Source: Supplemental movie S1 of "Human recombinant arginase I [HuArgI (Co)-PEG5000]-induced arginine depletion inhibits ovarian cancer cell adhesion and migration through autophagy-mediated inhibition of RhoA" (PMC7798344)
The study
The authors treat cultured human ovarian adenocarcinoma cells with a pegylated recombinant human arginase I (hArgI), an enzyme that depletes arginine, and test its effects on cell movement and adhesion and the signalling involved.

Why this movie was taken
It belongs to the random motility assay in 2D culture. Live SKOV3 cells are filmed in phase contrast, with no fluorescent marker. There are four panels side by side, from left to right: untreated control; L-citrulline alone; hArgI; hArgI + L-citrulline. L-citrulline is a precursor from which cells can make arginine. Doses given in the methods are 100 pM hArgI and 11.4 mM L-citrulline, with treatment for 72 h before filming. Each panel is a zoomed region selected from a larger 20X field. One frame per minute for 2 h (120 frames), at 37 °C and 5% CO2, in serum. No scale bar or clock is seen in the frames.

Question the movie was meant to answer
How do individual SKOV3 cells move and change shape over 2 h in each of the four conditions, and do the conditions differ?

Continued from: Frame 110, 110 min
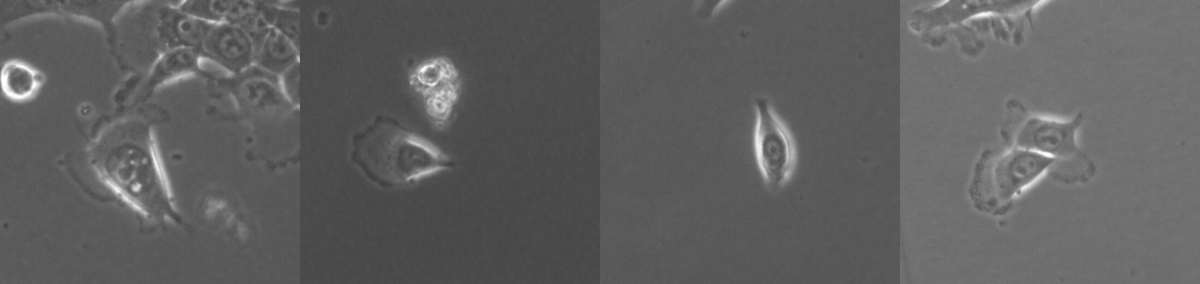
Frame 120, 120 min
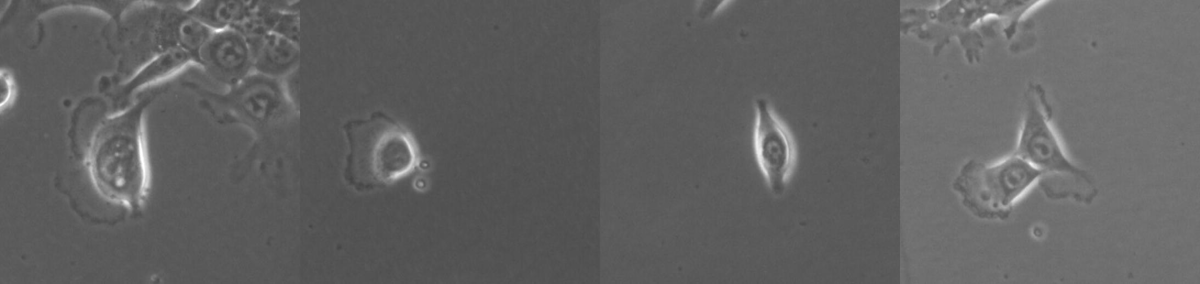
The citrulline cell turns its last tail release into real movement. The short point left at 110 min is absorbed by 112 min. The rear then rounds and thickens while the nucleus keeps moving toward the advancing lamella, so myosin contraction and protrusion now probably work together.

The control cell completes its polarity reversal: its lower tail is lost between 115 and 117 min, lamella spreads around that end and flank, and its upper end now meets or overlaps the slender neighbour's process.

With both additions, the upper cell loses its outer corner by about 113 min, then stretches between a lengthening process and its opposite lamella. The pair's contact narrows but holds.

The hArgI cell regrows a small lower tip without translocating. Over two hours it protruded least, while the combined-treatment cells stayed active. That fits arginine dependence and citrulline rescue, but so few cells cannot establish either.

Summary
SKOV3 cells crawl by extending actin-rich lamellae, gripping the substrate, and using myosin tension to pull the body forward and detach the rear.

The control cell lost its first tail within a minute, briefly touched a neighbour at about 8-11 min, then crept toward the cluster for an hour while swapping anchors. It backed away at 84-100 min and reversed polarity by 117 min, so turns cost it net displacement. The citrulline cell kept one direction and repeatedly released tails, mainly at 14-20, 47-48 and 109-112 min; its nucleus went furthest, a little over one cell length.

The hArgI cell protruded early, lost its lamellae by 24 min, then remained a spindle. It made a small foot at 27-40 min and withdrew its lower tip at 104-107 min, with almost no translocation. With both additions, two cells switched protrusive sides repeatedly and stayed in contact, so vigorous shape change gave limited displacement. The molecular machinery is inferred, since phase contrast shows only shape and movement.

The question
The movie answers this partly. Net nuclear displacement in the control was about half that of the citrulline cell, in each paired cell about a third, and in the hArgI cell under a tenth. Total paths were similar in the three active conditions. The citrulline cell differed by holding its course, with net distance about 0.9 of its path against 0.4 in the control and 0.3 in the pair; only the hArgI cell moved distinctly less. Comparing 0, 48, 84 and 120 min shows this best; 17 min shows that the hArgI cell still had a lamella.

This fits reduced motility under arginine depletion, with citrulline restoring movement but not directed travel. It does not establish a treatment effect: each region follows one or two cells, and neighbours differ between conditions. The full-field movie of the same dishes (S2) shows why this matters. Two other citrulline cells, one single and one in a pair, travelled only about a fifth as far as the one chosen, so citrulline itself cannot be said to speed movement. Another hArgI spindle stayed as still as the one followed. Many tracked cells and independent replicates are needed.

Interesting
First, the hArgI spindle keeps taut flanks and two persistent tips, and its one late tip release took several minutes where the other cells' large recoils took about one. Its immobility may reflect stable anchorage with too little protrusion, not simply weak adhesion. Confidence is low to moderate. Imaging labelled paxillin and actin, with adhesion turnover measurements and laser severing of one tip, would test this across many cells.

Second, the citrulline cell alternates slow tail stretching with release within minutes, and a rear spike seen by 72 min becomes a footed, probably anchored tail. Rear adhesion failure may therefore pace its travel. I am confident of the cycle, less so of its cause, because the nucleus also advances between releases. Traction force microscopy and mild myosin inhibition could test it.

Third, the combined-treatment pair stays joined for two hours while each cell repeatedly changes front. Cell-cell adhesion may transmit tension and limit net movement, or the cells may be recent sisters. Persistent contact is clear; mechanical coupling is only moderately likely. Cadherin imaging, junction ablation, lineage tracking and comparison with isolated cells in every condition would help.

